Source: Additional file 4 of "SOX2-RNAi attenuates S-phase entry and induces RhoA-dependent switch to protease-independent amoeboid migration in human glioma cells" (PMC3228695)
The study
The authors use retroviral vectors carrying short hairpin RNAs to stably knock down SOX2, a transcription factor and neural stem cell marker, in the human glioma cell lines U343-MG and U373-MG. They test what this does to proliferation, cell shape, adhesion, migration and invasion.

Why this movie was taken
It is one of several live recordings made to examine the shape and behaviour of knockdown cells. It follows a single U343-MG cell in a chamber slide at 37°C and 5% CO2, five days after transduction with a vector encoding hairpin shSOX2 #2378 and EGFP. Green is EGFP, which marks a transduced cell; it does not report SOX2 level or any particular structure. Single panel, widefield fluorescence on an inverted microscope. The printed clock (h:min:s) runs from 0 to about 1 h 50 min. Frames appear to be roughly 30 s apart judging by clock and frame count, although the methods state 5 or 10 min. No scale bar in the frames shown.

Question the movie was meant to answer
How do the shape and position of a single SOX2-knockdown glioma cell behave over time?

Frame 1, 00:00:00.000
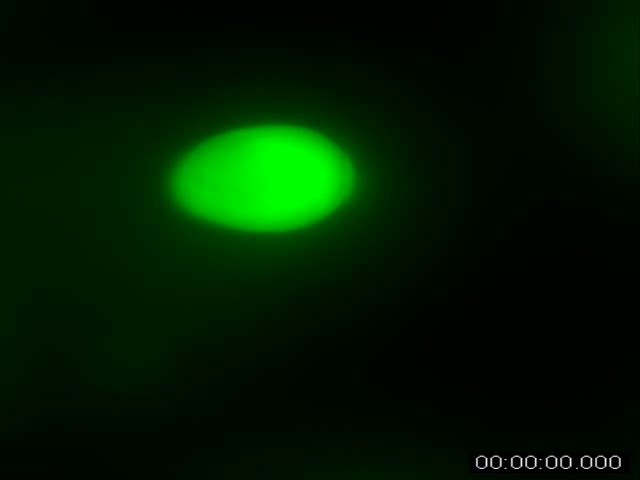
This U343-MG glioma cell carries a retroviral insert that makes a hairpin against SOX2 mRNA along with EGFP, so its fluorescence shows it was transduced five days ago but not how much SOX2 remains. A glioma cell on a flat substrate normally holds its shape through a balance of forces: actin polymerisation pushes out lamellipodia and processes, integrin adhesions anchor them, and actomyosin contraction rounds the body up and retracts the rear. SOX2 acts in the nucleus, so its loss could reach this machinery only indirectly, through genes controlling adhesion, the cytoskeleton or contractility. The recording asks whether such a cell keeps a stable shape and position over the coming hours.

At the start the cell is a compact, smooth ovoid with no visible lamellipodium, process or bleb, which suggests it is weakly spread and that cortical tension dominates. The clock's digits are proportionally wider than in the companion recordings, so the image may be stretched sideways and the cell rounder than it looks. Soluble EGFP normally fills the cytoplasm and nucleus, so the brighter end is probably where the cell is thickest, although the signal there looks saturated and thin protrusions could be lost in the glare. Rounding before mitosis, or a cell detaching or dying, could look similar; one frame cannot separate these. Faint, blurred signal at the field's edge probably comes from other transduced cells out of focus.

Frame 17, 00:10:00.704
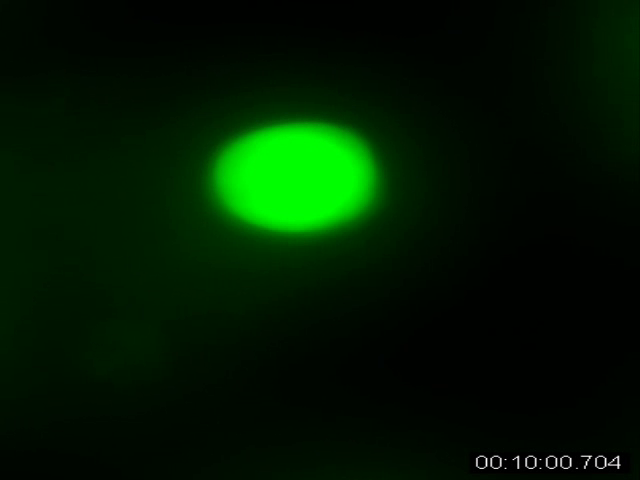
The cell shortens and rounds up while shifting its body along its long axis, as if it has let go at one end. The dimmer, tapered end has drawn in by about a fifth of the cell's starting length, while the opposite end has moved forward by roughly half as much, with the width almost unchanged. The faint background cells stay nearly in place, so stage drift does not explain this.

Most likely, adhesions under the thinner end released and cortical actomyosin pulled its cytoplasm into the main body. The bright, saturated region now fills nearly the whole cell, which fits a shorter, thicker body stacking more EGFP in the light path and supports the earlier reading of the dim end as thinner; a focus change could add to this. No lamellipodium is visible at the advancing end, so contraction or weak attachment is a likelier driver than crawling. The clock steps straight to ten minutes, so the retraction's true speed is unknown.

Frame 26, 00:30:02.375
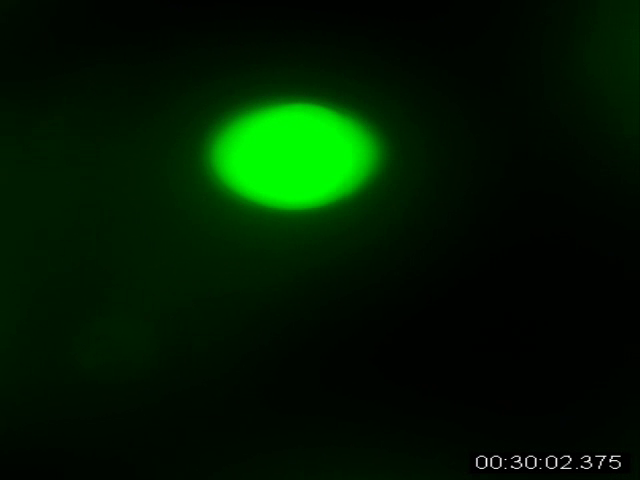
The cell keeps moving without spreading. It first shifts along its long axis, then slips back and sideways, ending displaced by about a fifth of its width. The faint neighbours do not follow this path, so stage drift alone is an unlikely cause.

By 20 minutes one shoulder bulges into a blunt, dimmer corner, which is gone by 30 minutes, leaving a smooth ellipse. This could be a bleb, where pressure pushes out weakly held membrane, a short actin-driven protrusion, or a loosely held body rolling. Images ten minutes apart cannot tell these apart.

The reversal fits a cell rocking on few adhesions, probably under cortical contraction, better than polarised crawling. Rounding has not continued: the cell is slightly longer and narrower than at 10 minutes, which weakens the case for mitotic entry. With no control cell here, none of this can be assigned to SOX2 loss.

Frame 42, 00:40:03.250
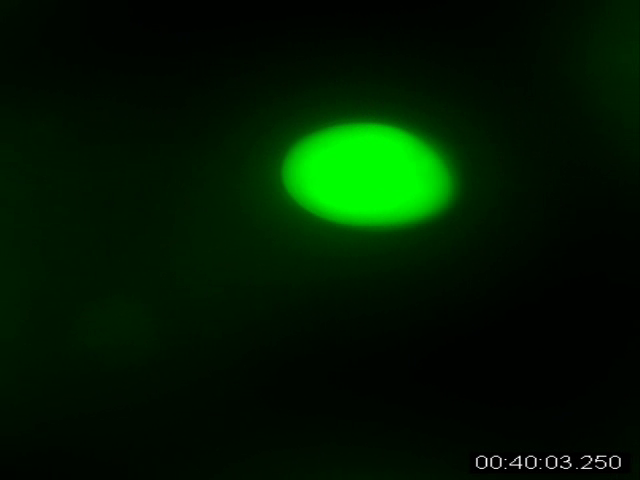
The cell moves bodily to a new place while keeping its size, travelling a little over 40% of its own length in ten minutes, mostly along its long axis, far more than in the previous interval. The faint neighbours do not travel with it, so the stage is not carrying it. Rocking over fixed contacts, the earlier reading, no longer suffices: most adhesions beneath it must have been released or replaced, if it was attached at all.

Its long axis turns slightly, and its leading end becomes blunter and dimmer while the rear edge sharpens, probably because the body tilts through the focal plane. No lamellipodium or stretched tail is visible, so spread, adhesion-dependent crawling is poorly supported. Contraction-driven amoeboid movement could suit this compact form, but passive rolling or drift in the medium could too. The image changes in a single step, so neither steady gliding nor a sudden slip can be excluded.

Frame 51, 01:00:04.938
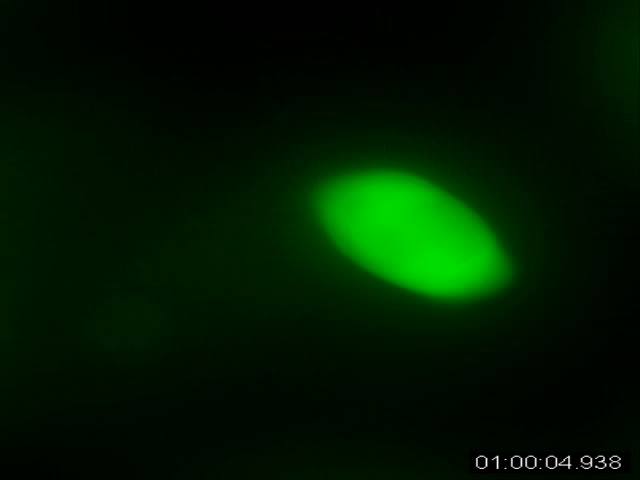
The cell first compacts, then lengthens and swings round. At 50 minutes it is slightly shorter and wider and has slipped mainly sideways, its tapered end softer. By one hour it is about 20% longer and slightly narrower, turned roughly 20°, and more than half its earlier length away. The neighbours move far less, and the shift is oblique to the cell's axis, so polarised crawling looks less likely still.

The EGFP signal falls out of saturation, leaving brighter ends and a dimmer middle. The neighbours keep their brightness, so exposure did not change. One explanation covers both steps: a loosely held body tips partly on end, then lies flatter, shortening the light path. Active elongation, as cortical tension relaxes or new adhesions form, could look alike, though no lamellipodium appears. A focus change could contribute, but bleaching is unlikely to act in a single step. Rupture is unlikely, since strong EGFP remains inside a smooth outline. The lengthening further weakens mitotic rounding.

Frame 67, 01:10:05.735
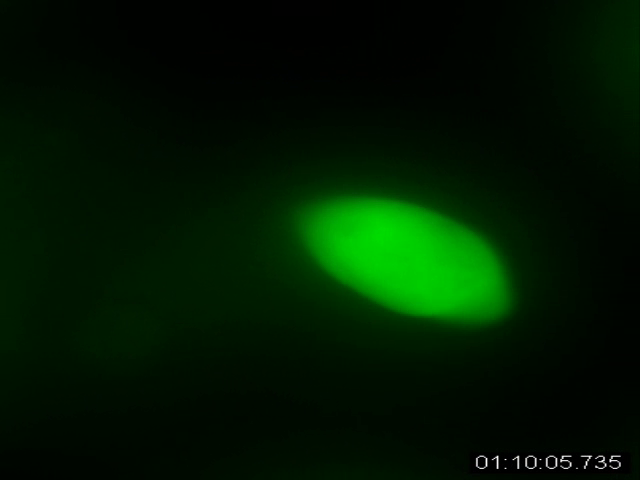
The cell keeps its elongated form and settles rather than rounding up again. It becomes slightly longer, turns a few degrees and moves about a tenth of its length, mostly sideways to its axis. That is far less than in the previous interval, and a faint neighbour shifts a little the same way, so some of it may be drift.

The main change is inside the outline. The bright patch near one end is gone, leaving EGFP brightest through the body's centre and toward the other end, while the dimmed end broadens into a blunt lobe, set off by a shallow notch. This lobe is probably thinner cytoplasm, perhaps a bleb, a short actin-driven protrusion or the start of local spreading; a tilted or rolling body could look similar. The sustained length fits a flatter-lying or newly anchored cell better than brief tipping. The lobe recalls the 20-minute bulge, which vanished within ten minutes, so its persistence matters.

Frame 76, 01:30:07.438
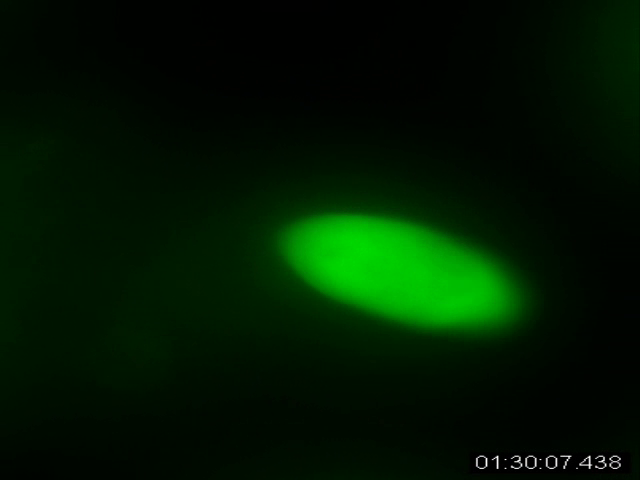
The cell keeps remodelling its outline but makes little headway. By 1:20 the dim terminal lobe has merged into a broader, rounded end, and the body looks bent, with a shallow hollow along one flank beside a blunt shoulder. By 1:30 both are gone, leaving a smooth ellipse slightly longer and narrower than at 1:10, its axis turned back and forth by several degrees.

The lobe therefore did not become stable spreading, and like the 20-minute bulge it was short-lived. A hollow that comes and goes suggests a soft cortex deformed by uneven actomyosin tension, though an asymmetric body rolling would also change profile. Net displacement is only about a twentieth of the cell's length, and a faint neighbour shifts at least as much, so the cell may hardly be migrating. Staying elongated in place fits some anchorage, or simply a settled cell. EGFP now fills the body more evenly within a continuous outline, which continues to argue against rupture.

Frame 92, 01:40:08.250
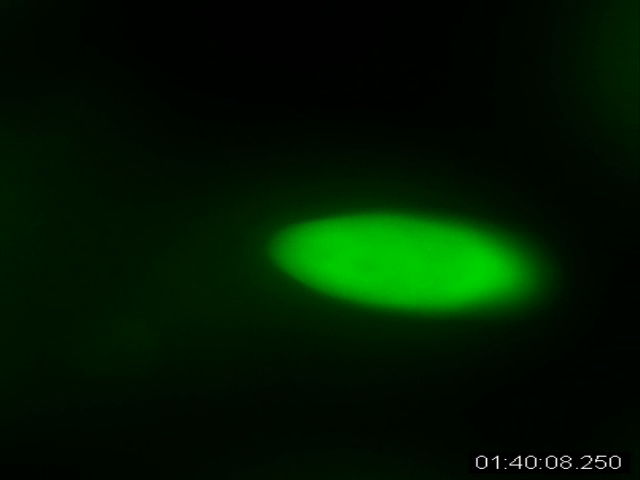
The cell pivots almost in place while lengthening slightly. Its long axis turns by roughly 10°, yet its centre moves only about a twentieth of its length, no more than a faint neighbour shifts. That neighbour does not show a matching rotation, so the turn probably belongs to the cell.

The outline grows a little under a tenth longer with little change in width. Cytoplasm spreading out from a thicker body could do this, but so could a tilted body settling flatter. The far end is now more tapered and softer-edged, which suggests that it lies at a different height or is thinner; a slow local extension is possible, though no lamellipodium is resolved. Turning about a near-fixed centre fits a few contacts beneath the middle, or a loosely resting cell nudged by the medium.

The smooth ellipse persists without a new lobe or hollow, so the cortex looks quieter than at 1:10 to 1:20. Faint dim spots inside may be organelles excluding EGFP. Continued elongation again argues against mitotic rounding.

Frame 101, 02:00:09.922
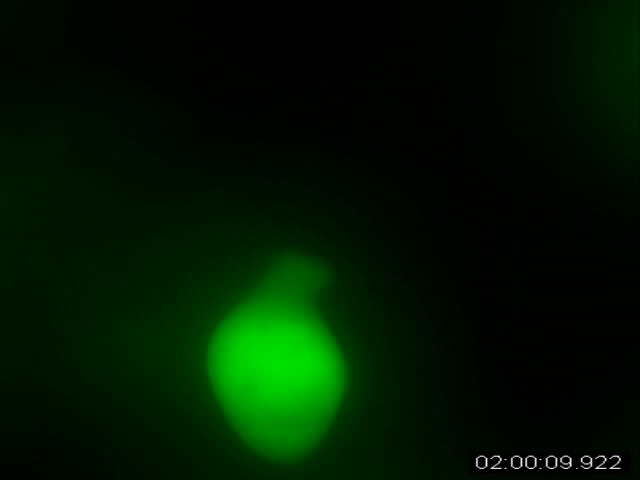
The cell abandons its settled ellipse and moves bodily while drawing its cytoplasm into a thick, pear-shaped body. By 1:50 it is slightly shorter, turned about 20°, and has shifted by a quarter of its length, with a blunt lobe at one end beside a shallow hollow. By 2:00 its centre lies about 60% of the 1:40 length from where it was, its axis has swung much further, the main body looks over 40% wider, and a dim, blunt process joins it through a narrowing neck. The neighbours barely move. This is as large a translocation as any before it; some of the apparent thickening could come from turning within a sideways-stretched image.

The process lies close to where the lobe was at 1:50, while the body has moved away. That suggests one end stayed attached as actomyosin pulled the rest in and the elongated end collapsed, making the process a stretched tail. A large bleb, a new protrusion or a tilting body could look similar.

The quiet seen at 1:40 was therefore only a pause. Rounding has returned, so earlier elongation no longer argues strongly against approaching mitosis, though nothing shows division. Strong EGFP within a continuous outline still argues against rupture, not against early death.

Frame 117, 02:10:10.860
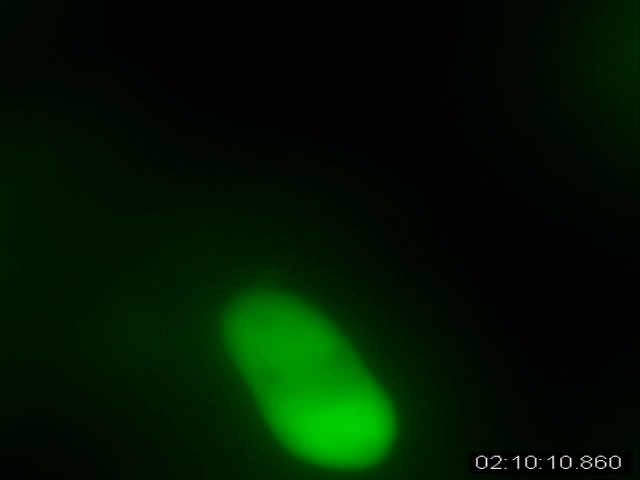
The cell undoes its rounding: the process is gone and the thick body has become a long, blunt-ended cylinder, about a quarter longer than the 2:00 body and roughly 15% narrower. Its axis has turned roughly 40°, but its centre has moved only about a sixth of its length, while the neighbours stay put.

The process may have lost its hold and been drawn back in, or the cell may have rolled to show another profile. The near end no longer sits where the process was, so any anchor there was brief, weakening the idea of a firmly attached tail. A very faint smudge beyond that end could be a thin remnant or blur.

EGFP is now brightest at the opposite end, probably the thickest part, and a small dim patch near one flank may be an organelle or vacuole excluding it. Re-elongation again weighs against mitotic rounding, and no division is visible. Repeated contraction and relaxation of a poorly spread cell fits best, but passive tumbling remains possible.

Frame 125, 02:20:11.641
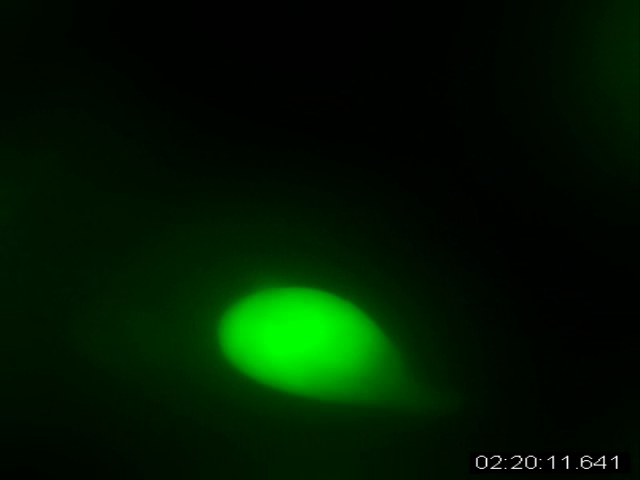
The cell gathers its cytoplasm into one end and becomes a teardrop, with a blunt, thick body tapering to a dim, pointed process. The blunt end stays about where the cell's dimmer end was at 2:10, while the axis turns some 35 to 40° and the previously bright, thick end disappears. EGFP is saturated again, now at the end that stayed put, so thickness has probably shifted from one end to the other; the neighbours neither move nor brighten noticeably.

One explanation is actomyosin squeezing cytoplasm toward a loosely held end, leaving a drawn-out tail. However, the process reaches beyond the outline at 2:10, so it is not simply a retraction fibre left where the cell had been. A newly extended process is possible, as is a tilted, pivoting body whose far end lies out of focus.

Such a tapered end is new here, but whether it is anchored is unknown. The shape does not suggest mitotic rounding, and EGFP retention argues against rupture.

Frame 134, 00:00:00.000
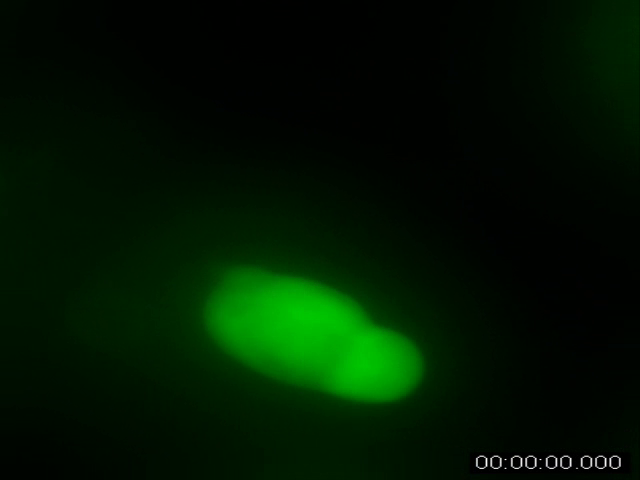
The cell draws in its tapered process and gathers cytoplasm into a rounded lobe near where the process began. By 2:30 a sharp neck separates this lobe from a longer main body. The lobe spans over a third of the cell's length and is about as bright as the body, so it holds plenty of EGFP-filled cytoplasm and is probably not thin. A small dim bulge also appears on the opposite shoulder.

The likeliest cause is cortical contraction driving cytoplasm into a weak region and forming a large bleb-like lobe. Unequal cytokinesis or a second, overlapping cell could look similar, but neither separated daughters nor an arriving cell is seen. Early death also remains possible.

The clock then restarts at zero, probably for a new recording, so the true gap is unknown. Both lobe and neck persist across it, with the cell shifted as a unit by about a twentieth of its length, perhaps through repositioning. That suggests a short gap, or a lobe steadier than the earlier bulges.

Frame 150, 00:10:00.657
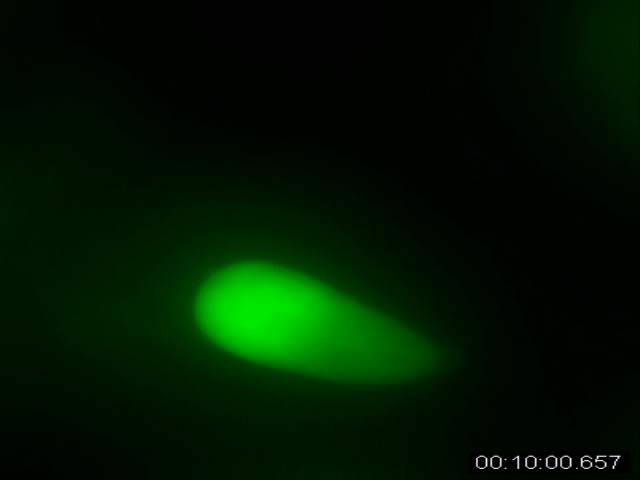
The cell takes back its lobe: the neck and the small shoulder bulge are gone, and its cytoplasm has moved into the opposite end. It is now a teardrop up to about a tenth longer overall, with its blunt end shifted only slightly and the neighbours still. EGFP is brightest in the blunt end, while the lobe's former site has become a dim, soft-edged taper reaching just past where the lobe ended.

A neck that vanishes argues against unequal cytokinesis, and no second cell is seen leaving, so a large bleb refilled and emptied by actomyosin pressure remains likeliest. The previous note's idea of a steadier lobe now looks weak. The teardrop resembles that at 2:20, suggesting repeated shuttling of cytoplasm. In other work, rounded fibroblasts held off the substrate show slow, irregular, myosin-dependent contractions (PMC4275901), though ten-minute sampling cannot show a rhythm. The taper may be thin or lie out of focus, so tilting remains possible. Strong EGFP still argues against rupture.

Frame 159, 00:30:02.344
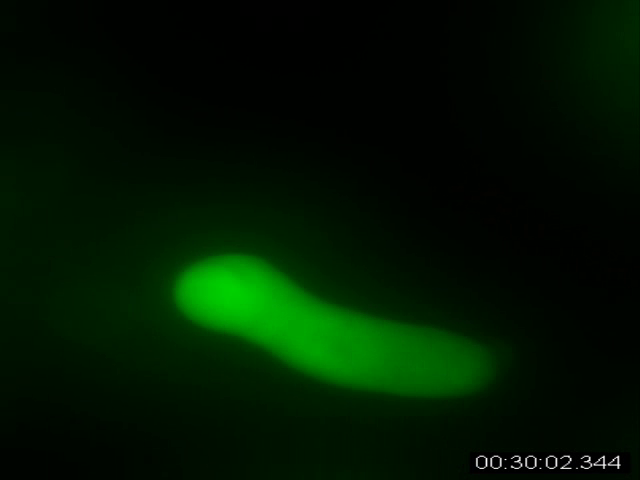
The cell stretches in both directions, in two different steps. By 20 minutes its body bends, the tapered end reaches further out, and a dim lobe bulges from the blunt end while peak EGFP drops by about a fifth, so cytoplasm has probably left the thick end. By 30 minutes this lobe is gone as a separate bulge. A bright, rounded head now occupies its site and extends beyond it, joined through a shallow waist to a blunter, better-filled far end. Overall the cell is about a third longer and a fifth narrower than at 10 minutes, while the neighbours stay put.

The lobe probably began as a bleb and was then filled, as actomyosin tightening around the body squeezed cytoplasm toward both ends. A tilted body settling flatter could add length, but rigid tilting does not explain the changing bend and waist. No lamellipodium is resolved, so this is not clear spreading, and the shallow waist alone is no evidence of cytokinesis.

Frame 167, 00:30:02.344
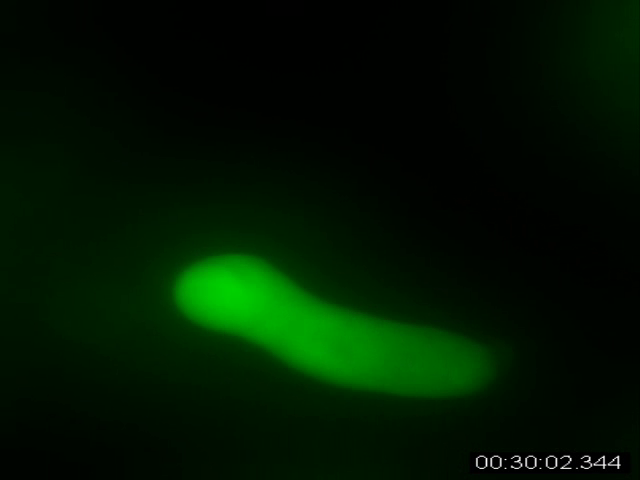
The cell shows no new behaviour here because no biological time has passed: the clock stays at 30 minutes and the same exposure is held. The bright rounded head, shallow waist and dimmer far end are therefore unchanged, and this is not evidence that the cortex has quietened, the cell has anchored or the waist has stabilised. The last real observation is still a cell caught partway through redistributing its cytoplasm, probably under uneven actomyosin tension. Whether the head would empty again, like the earlier lobes, or the waist would tighten cannot be told from a repeated image.

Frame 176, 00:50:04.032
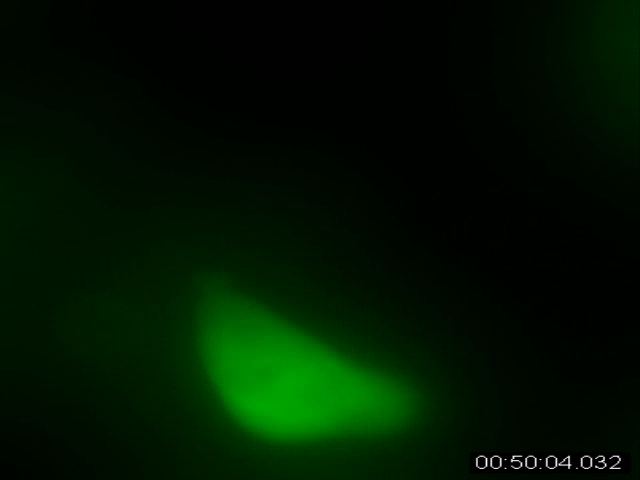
The cell collapses from its stretched form into a thick body, then redistributes its cytoplasm between two tapered ends. By 40 minutes it is over a third shorter, with a bright rounded body joined to a dimmer lobe and a faint, thin process lying where the head had been. By 50 minutes body and lobe have merged into an asymmetric wedge, while the neighbours stay put.

Actomyosin contraction probably pulled the cytoplasm in, leaving the process as a retraction fibre. One tip at 50 minutes lies close to that process and the other near the lobe's former end. A nearly straight flank spans them while the opposite flank bulges, which suggests contacts at both ends, though a rolling body could look similar.

EGFP dims without a clear gain in area, so flattening alone is a weak explanation; defocus, bleaching or leakage may contribute. The waist never became a cleavage furrow, further weakening cytokinesis.

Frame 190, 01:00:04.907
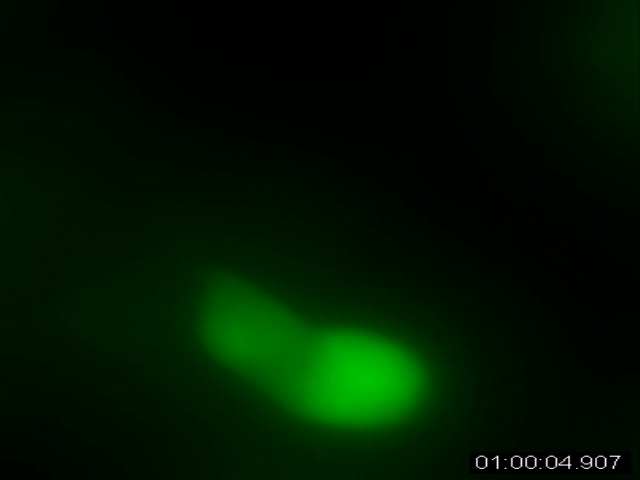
The cell shifts its cytoplasm into one end while its two ends largely hold their places. One of the two tapered ends has filled into a thick, rounded head about half the cell's length, the bulging flank has drawn in, and a dimmer trunk leads back to the other tip. Overall length is nearly unchanged and the neighbours stay put.

Actomyosin tightening around the trunk probably squeezed cytoplasm into a less contracted end, as suggested for the earlier lobes. Two nearly stationary tips strengthen the case for contacts at both ends. Rolling about the line between them could move a bulge from flank to flank, but would not easily carry it along the cell to one end.

EGFP brightens in the head and dims in the trunk, while the cell's summed signal stays about where it was at 50 minutes. The head's gain is therefore a redistribution, and it does not settle whether defocus, bleaching or leakage lowered the signal before. The one-sided shallow notch beside the head is no evidence of cytokinesis, and no lamellipodium is resolved.

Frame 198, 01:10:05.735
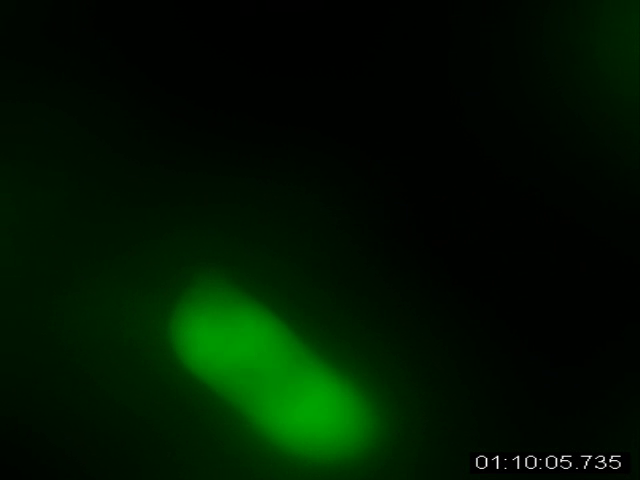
The cell evens out its cytoplasm: the bright head empties back into the trunk, the notch beside it disappears, and the whole becomes a straight, blunt cylinder. EGFP dims in the former head and rises in the trunk, which also widens, while overall length barely changes. That opposite shift fits cytoplasm flowing back as actomyosin tension around the trunk relaxes or the head's cortex tightens; defocus or bleaching alone would not brighten one end while dimming the other, though a tilting body might.

The axis turns by about 15 to 20° as the head end swings away by roughly a quarter of the cell's length, while the faint opposite tip stays nearly in place and the neighbours hold still. The earlier case for contacts at both ends is therefore weakened: at most the trunk tip still looks anchored, with the cell pivoting about it.

EGFP is slightly dimmer mid-body, but without a furrow this is no sign of cytokinesis.

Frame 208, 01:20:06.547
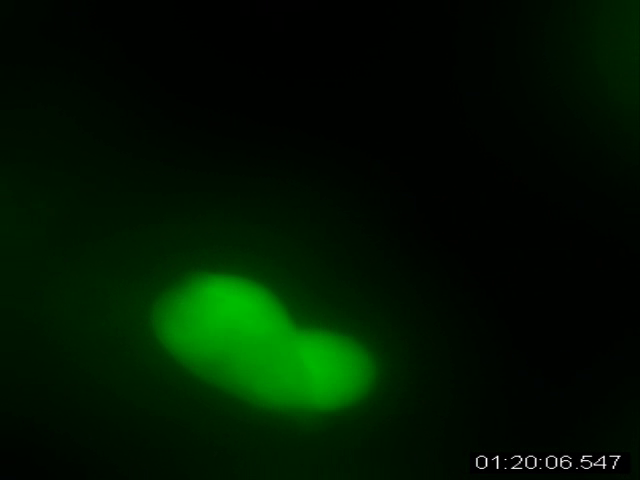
The cell kinks and splits its cytoplasm unevenly between two rounded parts. The straight cylinder of ten minutes ago becomes a large body joined to a lobe about a third of the cell's length, with a sharp notch on one flank while the other stays smooth. Its overall length hardly changes, and EGFP brightens at both ends, as expected if contraction thickened them, although a sharper focus could contribute.

Uneven actomyosin tension pulling in one flank is the likeliest cause. An oblique EGFP step runs inward from the notch, suggesting a fold where lobe and body overlap. A one-sided furrow or a second cell partly beneath it could look similar. The notch forms near the dimmer mid-body seen at 1:10, so cytokinesis needs rechecking, but this cell's earlier necks all reopened.

The axis turns by about 15° while the neighbours stay still. The lobe end moves most, but the other end also bulges outward, burying the supposedly anchored faint tip, so a pivot there is now less certain.

